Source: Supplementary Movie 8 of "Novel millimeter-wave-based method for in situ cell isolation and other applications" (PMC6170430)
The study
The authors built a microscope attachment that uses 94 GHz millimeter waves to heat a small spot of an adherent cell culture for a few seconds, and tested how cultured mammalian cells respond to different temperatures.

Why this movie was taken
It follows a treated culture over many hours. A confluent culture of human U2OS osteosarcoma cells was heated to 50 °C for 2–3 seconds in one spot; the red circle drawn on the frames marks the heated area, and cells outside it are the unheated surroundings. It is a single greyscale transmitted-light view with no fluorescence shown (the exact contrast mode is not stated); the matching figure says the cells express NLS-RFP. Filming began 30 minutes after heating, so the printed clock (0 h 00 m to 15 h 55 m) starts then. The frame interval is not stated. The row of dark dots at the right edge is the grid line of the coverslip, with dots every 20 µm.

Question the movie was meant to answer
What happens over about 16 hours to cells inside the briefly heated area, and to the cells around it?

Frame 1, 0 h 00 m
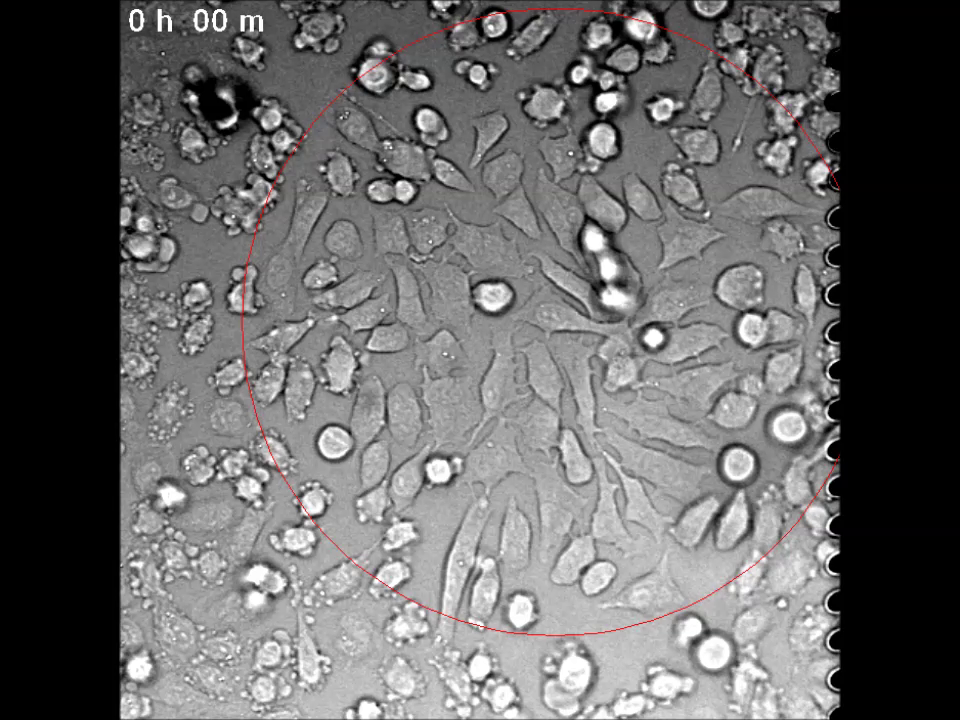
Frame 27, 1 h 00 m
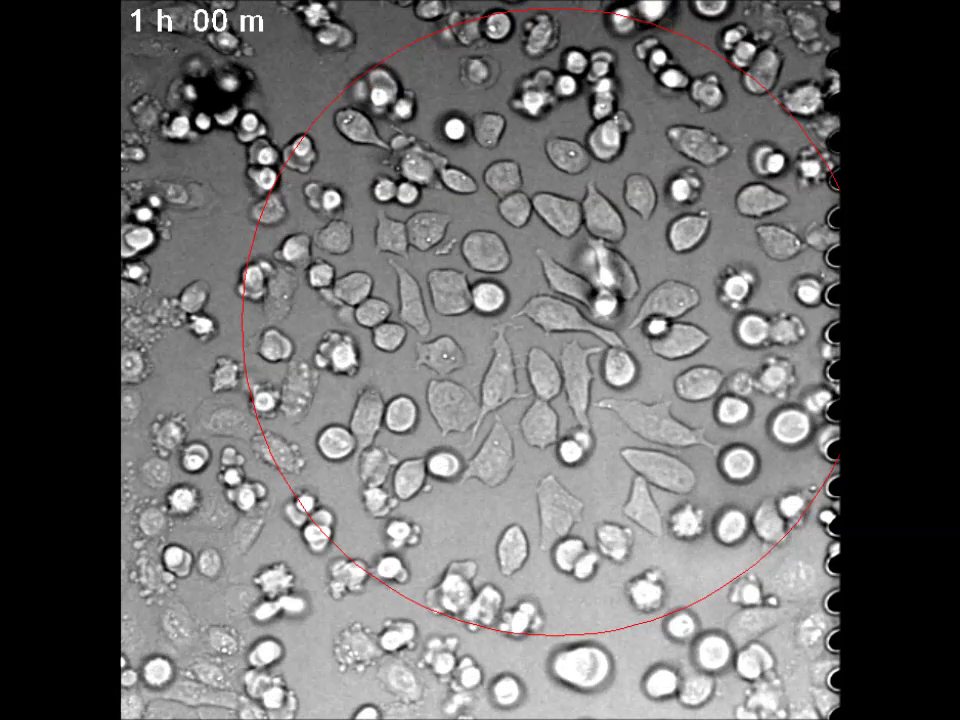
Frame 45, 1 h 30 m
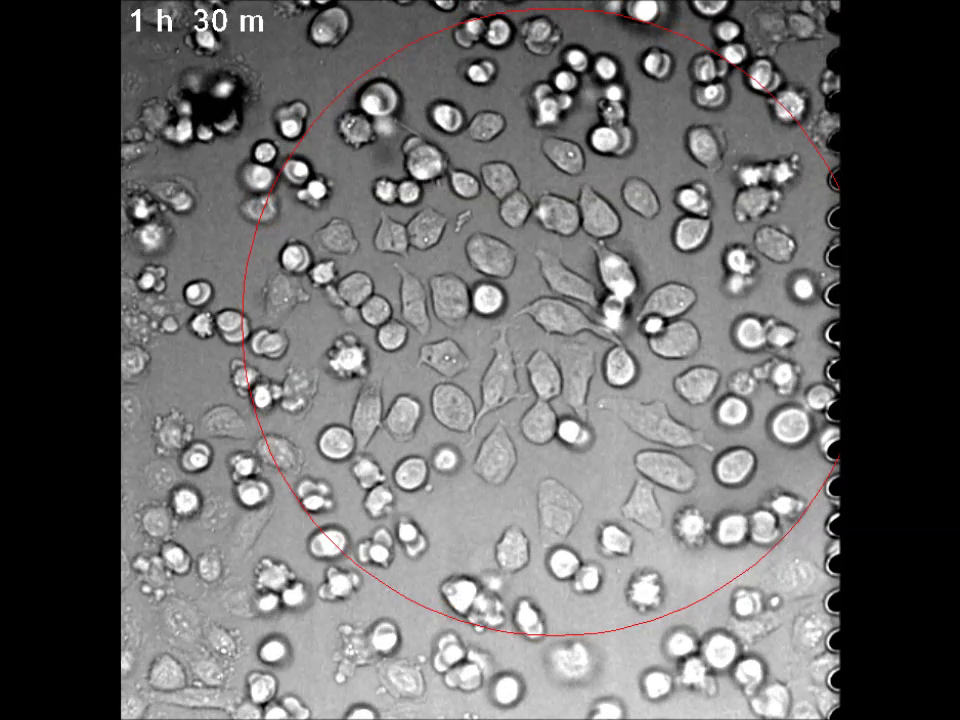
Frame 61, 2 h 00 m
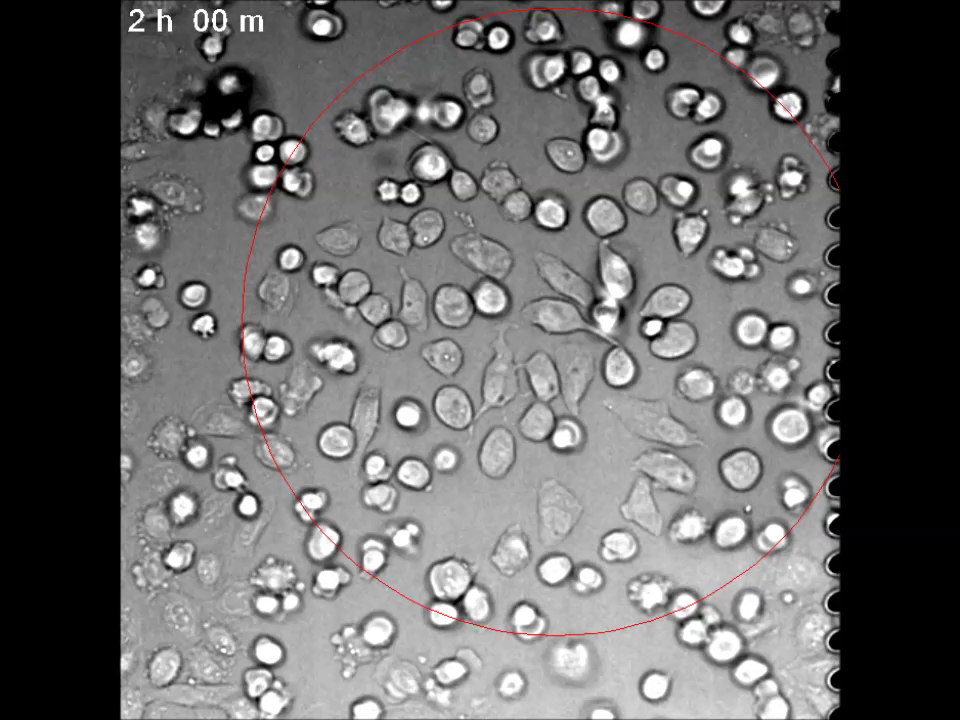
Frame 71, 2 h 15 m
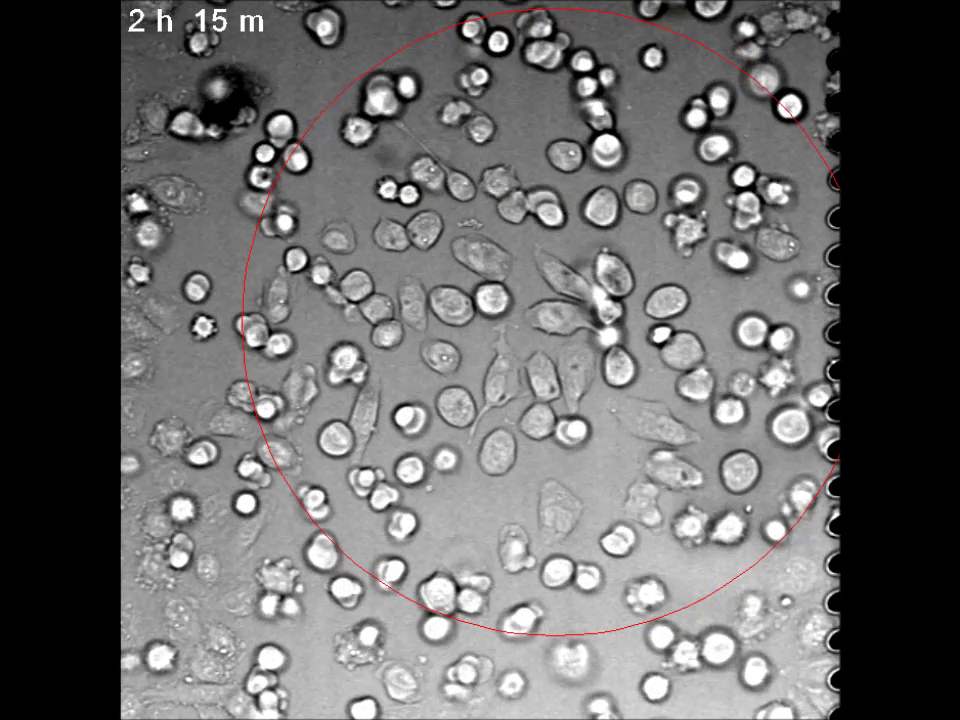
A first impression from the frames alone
Appearance at 30 minutes is roughly the reverse of later outcome: central cells look intact but end rounded, while the blebbed surround becomes a flat sheet. At 0 h 00 m the central cells are flat and angular, while rim and outside cells are contracted and blebbed. By about 2 h 45 m the centre has rounded cell by cell and mostly stays rounded to 15 h 55 m. The outside becomes mainly flat. It is known that contraction and blebbing need working actomyosin and ATP. I infer that the hottest cells were briefly unable to contract (stiffened, ATP-poor, or with inactivated myosin), while less heated cells reacted at once and some recovered. Early blebbing may then mark a working cell more than a doomed one. The outside could instead be repopulated by survivors or by cells from beyond the field.

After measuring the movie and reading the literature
Doomed heated cells look calm at first
Half an hour after a spot of human cells is briefly heated, the doomed cells in the middle still look flat while cells at and beyond the edge have shrunk and blistered; 10 of 24 followed cells outside the edge flattened again, mostly the farther ones, and the rest did not.

The tests that would settle the cause cannot be run here: there is no temperature map, no contractility or ATP readout, and no sham-heated movie. What follows about mechanism is inference.

Thirty minutes after a spot of U2OS cells was heated to 50 °C for 2-3 seconds, the middle looks least disturbed. Its cells are flat and angular, while rim and outside cells have pulled in and many bleb. The picture then turns over. Bright, rounded area begins at about 1-5 % in the inner 85 µm and 11-12 % outside; by 13-15.5 h it is 9-11 % in the inner zones and 4-8 % outside. Object counts agree: the centre rises from 4.6 to 12 per 10^4 µm², the far outside falls from 17 to 5, and the rim barely changes. The first reader's timing was too early: 14 of 22 flat central cells had rounded by 165 min and 20 of 22 by about 5 h. None spread again by 10 h, and a few blebbed late.

Outside, 10 of 24 blebbed or contracted cells respread as the same cell and 14 did not by about 7 h. Distance mattered: 8 of 10 at 45 µm or more recovered, 2 of 14 nearer (median 60.5 against 24.5 µm, p=0.003, or 0.015 if one ambiguous near cell counts as recovered). I chose and scored these cells unblinded, in one field, and chose the split afterwards. So newcomers are not the whole story, but early blebbing does not by itself mark a survivor. The near cells I tracked rounded outside the circle, which qualifies the paper's remark that such cells floated out and suggests lethal heating reached past the line.

Movie 6 (A549) repeats the early half: strongest contraction near the future washout edge, with a flatter centre that is lost. Movie 7 cannot test it. Recovery outside rests on one movie.

The central half is largely in the paper, which says heated cells first show no obvious damage except leaking nuclei; Figs. 4, 6a, 7a and Supplementary Figs. 2 and 3 show it. I did not find outside blebbing or its reversal described. Figs. 6a and 7a show calm outside cells, so this field may be unusual.

The likeliest reading is graded heat dose with a non-monotonic early shape response. That the hottest cells cannot contract is only suggested by 70 °C cells that stay flat. Recovery from blebbing is known for another stressor (PMC10329692), so this is a new case of a known kind.

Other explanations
1. Early blebbing marks a working, surviving cell (first reader's extension). For: 10 of 24 outside blebbers recovered. Against: 14 of 24 did not, and the tracked rim cells ended round. About 10 % as a general rule.
2. Flat outside cells are only newcomers. For: flat cells do enter late, and the paper reports migration. Against: 10 same-cell recoveries. 10 % as sole cause; likely a contributor of unmeasured size.
3. Central cells round late because neighbours hold them, while edge cells feel a tension mismatch. For: stretched interior rows and contracted border cells in Fig 7a. Against: outside cells bleb singly more than 60 µm away. 25 % as contributor.
4. Outside blebbing is culture stress or handling. For: no sham control, and calm outside cells in Figs 6a and 7a. Against: ring-shaped contraction in Movie 6 and Supp Fig 2. 20 %.
5. Circle undersized or off-centre, so near outside cells were lethally heated. For: 12 of 14 within 45 µm did not respread. 45 % as contributor.
6. Display, focus or repeated-frame artefact. Against: cells change shape over many independent images. <3 %.

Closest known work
Nearest opened: PMC6170430 (source). Same: doomed 50 °C cells look undamaged and round late; 70 °C cells stay flat. Left as new: blebbing outside the circle, distance-dependent same-cell recovery, and the measured rim-before-centre order.
PMC10329692 (opened). Same: shrunken, blebbing cells fully recover once a stressor is removed, followed by time-lapse. Differs: ethanol on neuronal lines, no heat gradient.
PMC6813304 (opened, passages). Same: millimetre-wave pulses, apoptosis falling steeply with distance. Differs: melanoma cells stained at 6 h; no early shape or recovery in the passages read.
PMC10889624, PMC8876919 (openings only): sublethally heated cells survive; no spatial bleb time course in the openings.
Older CHO work on heat-induced blebbing and survival is recalled from memory only and was not returned by the searches.

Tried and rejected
Local standard deviation as a rounding index was too sensitive to focus and debris; replaced by masked bright area and object density. Automatic hole fit in Movie 6 was cut by the grid line, so its rings are approximate. A by-eye YO-PRO-1 centre-rim comparison was dropped because migrants cannot be separated from original cells. Early blebbing as a survival marker: against it, 14 of 24. 'Centre rounded by 2 h 45 m': narrowed, 14 of 22. 'Recovery only beyond 45 µm': dropped, since two nearer top-right cells (+29, +39 µm) respread.

